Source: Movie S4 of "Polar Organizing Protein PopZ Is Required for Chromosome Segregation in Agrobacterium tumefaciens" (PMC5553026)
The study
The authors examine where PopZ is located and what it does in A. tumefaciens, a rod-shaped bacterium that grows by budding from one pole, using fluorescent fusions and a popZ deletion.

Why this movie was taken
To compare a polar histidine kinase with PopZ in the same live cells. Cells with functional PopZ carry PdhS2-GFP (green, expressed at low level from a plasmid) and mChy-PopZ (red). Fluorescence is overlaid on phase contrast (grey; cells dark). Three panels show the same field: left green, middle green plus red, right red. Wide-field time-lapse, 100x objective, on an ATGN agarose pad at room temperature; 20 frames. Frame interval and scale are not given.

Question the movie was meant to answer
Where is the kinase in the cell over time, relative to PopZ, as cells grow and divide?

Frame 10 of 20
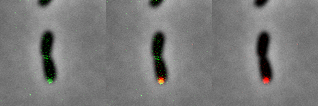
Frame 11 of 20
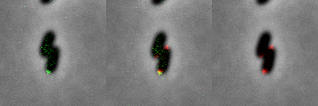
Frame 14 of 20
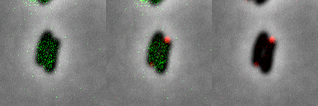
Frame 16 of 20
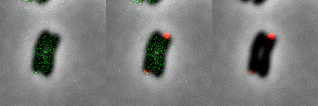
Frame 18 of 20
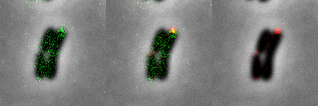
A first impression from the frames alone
PdhS2 outlasts PopZ at the former growth pole. Seen: PdhS2 gathers on the PopZ-bearing tip by frame 10. PopZ then shrinks there in frames 11-12 while a looser PdhS2 focus persists. In the second generation, the kinase focus of the cell with the large PopZ cluster stays bright in frames 19-20 while tip PopZ falls to a trace and then becomes undetectable. In its sister, PdhS2 collects in frame 17 as tip PopZ is already fading. Inference: once captured, the kinase is held by something other than a large PopZ cluster, such as another polar protein, a membrane or wall property of the aging tip, or self-association. The background predicts simple comparison or overlap, not this ordered hand-over. PopZ below detection could still be present.

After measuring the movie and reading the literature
Kinase stays at the tip while PopZ leaves
At three of the four growing tips in this one movie the kinase PdhS2 stays bright while most of the scaffold protein PopZ leaves, but at only one tip was the kinase seen alone after PopZ had gone, and the authors already report this behaviour.

What could not be tested comes first. No file shows PopZ removed after PdhS2 has reached the pole, nor PdhS2 in cells lacking PodJ. What holds the kinase is therefore untested, and all counts come from one movie of one lineage.

Agrobacterium grows from one pole, where PopZ sits; at division PopZ moves to the new pole (Fig 2). The first reader saw PdhS2 gather on this tip and stay as PopZ shrank, and concluded that something other than a large PopZ cluster holds it.

The strict claim, PdhS2 present after PopZ has gone, holds at 1 of 4 poles: the right-hand second-generation tip, where PopZ drops 131, 38, 11 and PdhS2 stays 104, 116, 101 in frames 18-20. At the starting pole both vanish together in frame 3. At the first division's tip the order is reversed: PdhS2 sinks into noise in frame 13 with a PopZ trace still there. The sister tip never exceeds body speckle (0 of 5 frames). With 20-minute frames and clipped display values, a strict order is not shown.

The narrower claim, that PdhS2 does not fall in step with PopZ during relocation, holds at 3 of 4 poles. At the first division's tip PopZ falls 183, 99, 34 in frames 10-12 while PdhS2 is 86, 76, 93. The green foci beat every body position at four smoothing scales. PopZ reappears at new poles, so bleaching and defocus are poor explanations.

The inference is right that a large PopZ cluster is unnecessary: PdhS2 forms foci at three poles in one movie of cells lacking PopZ. That also argues against capture by PopZ. But at both poles where PdhS2 loss was filmed it went with, or before, the last visible PopZ, so a shared cue or a contribution of residual PopZ in normal cells remains possible. PodJ is the authors' suggested upstream cue, not tested here.

The finding is not new. The Results state that PdhS2 stays at the old pole through PopZ relocation and is independent of PopZ. The legend of this movie says it disappears after PopZ has gone, Fig 3C appears to show this cell, and Fig 6 draws the state. PMC7003649 also describes PdhS2 leaving the ageing pole. What is added is only per-pole numbers and two exceptions to the legend's order.

One loose end is weak: a mutant focus lasts 230 min, but the other two mutant foci are transient and that cell hardly seems to grow.

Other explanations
1. Residual PopZ below display threshold still tethers PdhS2 in wild type (15%): for, traces in frames 11-13 and 18-19 and co-loss at 2 of 2 filmed endings; against, delta-popZ foci.
2. Bleaching, focus or display scaling makes the hand-over (under 5%): against, red reappears at new poles; the authors' photoconversion experiment (20 cells in each of 3 experiments) moves PopZ to the new pole. Clipping still limits ratios.
3. Over-expression or aggregation of the fusion (10%): for, plasmid expression, function of the fusions unknown, one mutant focus that never moves; against, foci at poles A and B dissolve.
4. The movie is M3 (PdhS1 or DivJ): rejected. M4 is described as 20 frames with three views; M3 is an 11-frame two-panel movie.

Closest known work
PMC5553026 (opened): the source; same observation, same movie, same conclusion that PdhS2 localization does not need PopZ. Only the per-pole numbers and the exceptions here are additional.
PMC7003649 (passages opened): PdhS2 dynamically localizes to the new pole and delocalizes as it becomes the old pole; same kinase, no PopZ channel in the passages read.
PMC5686542 (passages opened): PopZ at the growth pole, PodJ proposed to regulate growth-to-old pole transition; no PdhS2 in the passages returned.
PMC3577659 (passages opened): FtsZ localization; no PdhS2 localization in the passages read.
PMC10790692, PMC8980812, PMC10127582 (abstracts only): in Caulobacter PodJ localizes PleC and binds PopZ; a lead, not a test.

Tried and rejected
Sister pole D as a second example: 0 of 5 frames above body speckle at four smoothing scales. Fixed order 'PdhS2 leaves last': tied at pole A, reversed at pole B. Bleaching, defocus, repeated frames and wrong movie: not supported. A shared property of polar kinases: in M3 PdhS1 and DivJ are stable at old poles after PopZ leaves, unlike PdhS2.

